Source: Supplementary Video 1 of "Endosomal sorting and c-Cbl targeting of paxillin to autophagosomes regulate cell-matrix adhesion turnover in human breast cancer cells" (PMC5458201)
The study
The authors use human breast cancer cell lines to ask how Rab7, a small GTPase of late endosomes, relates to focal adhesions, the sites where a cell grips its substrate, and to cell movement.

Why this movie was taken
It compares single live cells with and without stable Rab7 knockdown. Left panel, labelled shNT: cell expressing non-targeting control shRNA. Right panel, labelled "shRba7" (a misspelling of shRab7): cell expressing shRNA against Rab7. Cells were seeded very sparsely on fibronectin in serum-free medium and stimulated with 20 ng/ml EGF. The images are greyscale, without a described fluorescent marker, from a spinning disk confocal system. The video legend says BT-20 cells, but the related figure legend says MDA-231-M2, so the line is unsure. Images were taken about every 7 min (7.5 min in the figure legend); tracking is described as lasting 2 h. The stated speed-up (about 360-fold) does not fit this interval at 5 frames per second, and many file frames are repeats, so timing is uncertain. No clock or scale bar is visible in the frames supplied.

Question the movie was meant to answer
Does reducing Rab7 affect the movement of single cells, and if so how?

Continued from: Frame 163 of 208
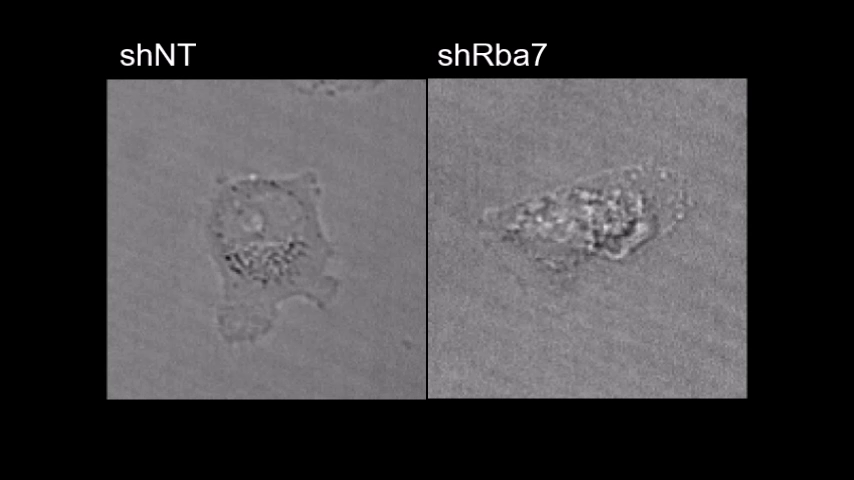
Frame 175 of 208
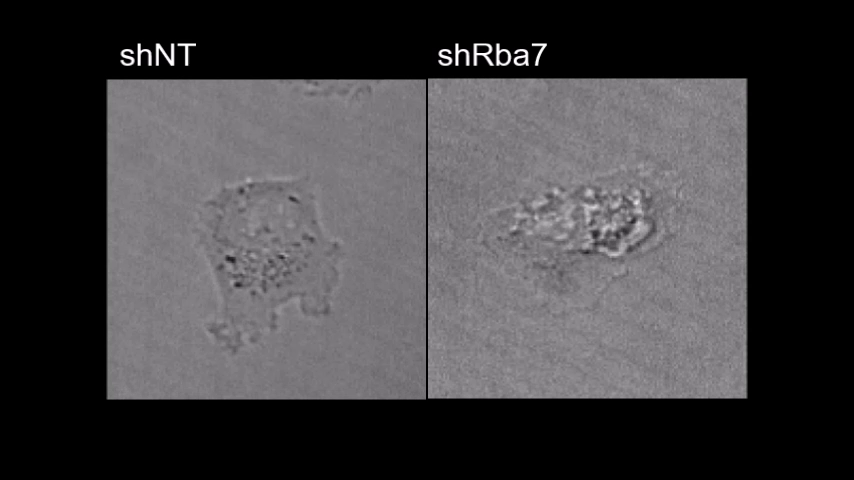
The control cell has re-spread the flank it had just pulled in: a ruffled fringe again borders the probable nucleus, so last note's narrowing was temporary. Actin assembly has probably restarted there as tension eased. The lower lobe reaches slightly further out but its tip is ragged and narrower, while the side lobe has rounded and lengthened, and the flank above it bulges outward. The small rear-corner knobs have been absorbed, yet the rear edge holds its place. The dense granule band has loosened into scattered vesicles, confirming that its compaction was brief. Pushing on several sides with the rear still held leaves the nuclear region almost stationary.

The Rab7-knockdown cell shifts its spreading around a fixed body. The beads beyond the ridge have disappeared and that margin is fainter, while a thin, scalloped margin now appears below the ridge, through new protrusion or a change of focus. The ridge itself persists with little change. Both cells remain active at their edges, but neither shows clear travel over this interval.

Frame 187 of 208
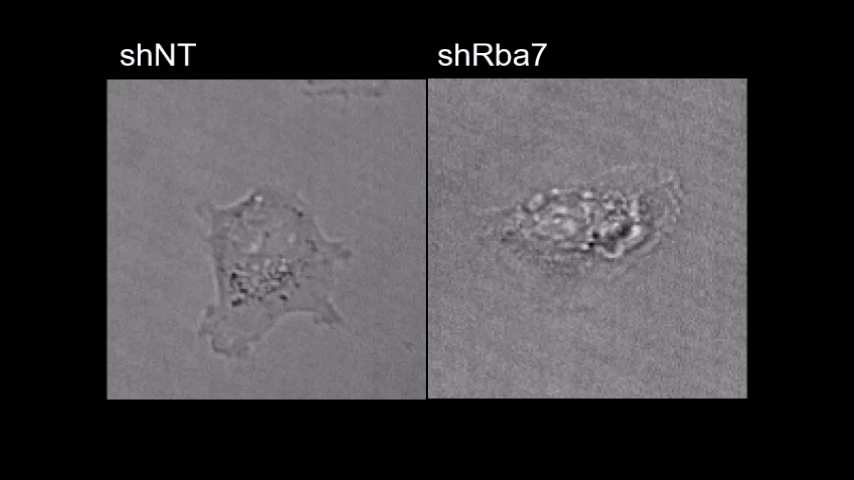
The control cell now releases its rear and draws its body forward, its clearest coordinated step so far. The rear edge, nearly held through recent intervals, has pulled in and rounded: one corner has collapsed, while the other has become a spike beside a concave margin. The nuclear region has jumped toward the lower lobe by about a quarter of its length, and the granules have shifted with it, so this is body displacement rather than organelle rearrangement alone. Myosin contraction probably overcame the rear grips. The lobe has smoothed and broadened but gained little reach, so the body is catching up with a front already laid down. The side lobe has sharpened into a point, with a taut arc between the two suggesting tension between gripped points.

The Rab7-knockdown cell extends its thin sheet beyond the ridge, where layered margins suggest ruffling, and the margin below has faded. The ridge keeps the rounded pocket in its lower arm. Granules have drawn in slightly at the opposite end, but the body stays nearly put. This contrast fits poorer coupling of protrusion to rear release, though one pair of cells cannot establish it.

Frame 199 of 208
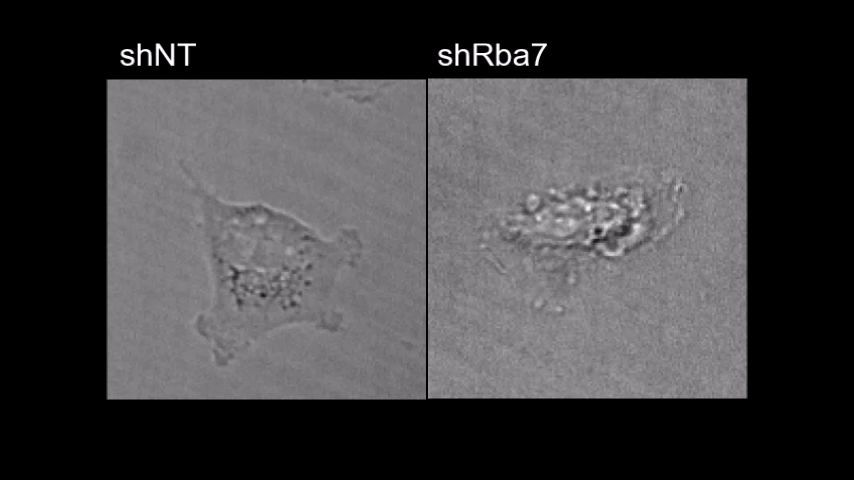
The control cell continues to haul in its rear, which supports real body displacement in the last note. The rear margin has moved further inward and now runs taut between two corners, while the granules, and slightly the nuclear region, have edged toward the lower lobe. Myosin tension is probably concentrated along this margin. One corner bears a long, thin tail. Its tip lies close to where a rear corner stood six images earlier (frame 125), which fits a retraction fibre still fixed at an old grip; no fibre was visible there in between, so a new fine protrusion cannot be excluded. Protrusion still competes: the lower lobe has narrowed to a ragged tip, the pointed side lobe has rounded into a ruffled knob, and the flank opposite the tail has pushed out a beaded extension.

The Rab7-knockdown cell remodels around a nearly fixed body. Its ridge and pocket persist, and a round vesicle stands out near the opposite end, though nothing marks it as endosome or macropinosome. Thin, layered margins still lie beyond the ridge. Bright spots and a short fold have appeared off the lower flank, possibly ruffles on a thin sheet, though loose material or focus could explain them.

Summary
EGF-treated cells move when actin-driven protrusion, integrin grip, myosin tension and rear release work together. The control cell did this in small steps while its edge fluctuated. Its lamella split into competing lobes (about frames 31–67), a lower lobe led from about 91–103, and the margin between lobes bowed into a deep arc (139–163). The rear finally rounded and drew in at frames 187–199.

Its body crept forward almost throughout: the nuclear region was over half a nuclear length from its start by frame 67, about four-fifths by 103 and about 1.3 nuclear lengths by 199. A background speck moved less than a tenth of a nuclear length, so stage drift does not explain this.

The Rab7-knockdown cell extended and withdrew thin sheets, moved its vesicles and reshaped an inner ridge, but its body centre ended only about a tenth of a (control) nuclear length from where it began. The movie holds 17 distinct images, each repeated about 12 times; at 7.5 min apart they span 2 h, which puts frame 103 at 1 h.

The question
In this pair, reduced Rab7 goes with almost no net body movement, less than a tenth of the control's, although the edge stays active. Frames 1, 43, 103, 151 and 199 show it best: the control nuclear region moves away from its start while the knockdown granular body stays put. Protrusion is therefore not obviously blocked; stable polarity, traction or rear release may be impaired.

The movie answers the question partly. It suggests slower net migration, but with one cell per condition, chance differences cannot be excluded. The control also starts near the edge of another cell and moves away from it, which could have biased its direction; and the knockdown panel has no fixed mark to check drift. Adhesions are not visible, so the cause remains a guess. In lung cancer cells Rab7 depletion alters speed, directness, β1-integrin and Rac1 activity (PMC6721790), and autophagy is thought to help take adhesions apart by sending components such as paxillin to lysosomes (PMC7417463), a route Rab7 might serve. Tracking many cells, a second shRNA and rescue with shRNA-resistant Rab7 would be needed, with labelled paxillin to time adhesion release.

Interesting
1. The knockdown cell's inner ridge persists; its lower arm curls up (frame 139) into a near-closed loop (151) that partly opens (163) but leaves a rounded pocket to the end (199). It may be a dorsal ruffle with altered turnover, a failed macropinocytic cup, a vacuole, or just the steep side of a thick cell body. Confidence in the persistence is good, in any identity low. Test with Lifeact and fluorescent dextran uptake in many cells, with Rab7 rescue.

2. The control cell's granules mostly lie between its nuclear region and its leading lobes, even as the front turns (frames 43, 151, 199), whereas the knockdown's fill much of the body. Organelle polarity may follow or help stabilise the front. I am fairly sure of the position, but not of its role or of Rab7 dependence. Test with LysoTracker, centrosome and microtubule labels, and brief nocodazole treatment.

3. The control cell turns through competition: lobes split, merge, shrink and re-extend, and the lower one leads from about frame 91. Local Rac or PI3K activity might choose the winner. I am confident of the turn, but not of its mechanism. Test with Rac and PIP3 biosensors, then by light-activating Rac in a losing lobe.

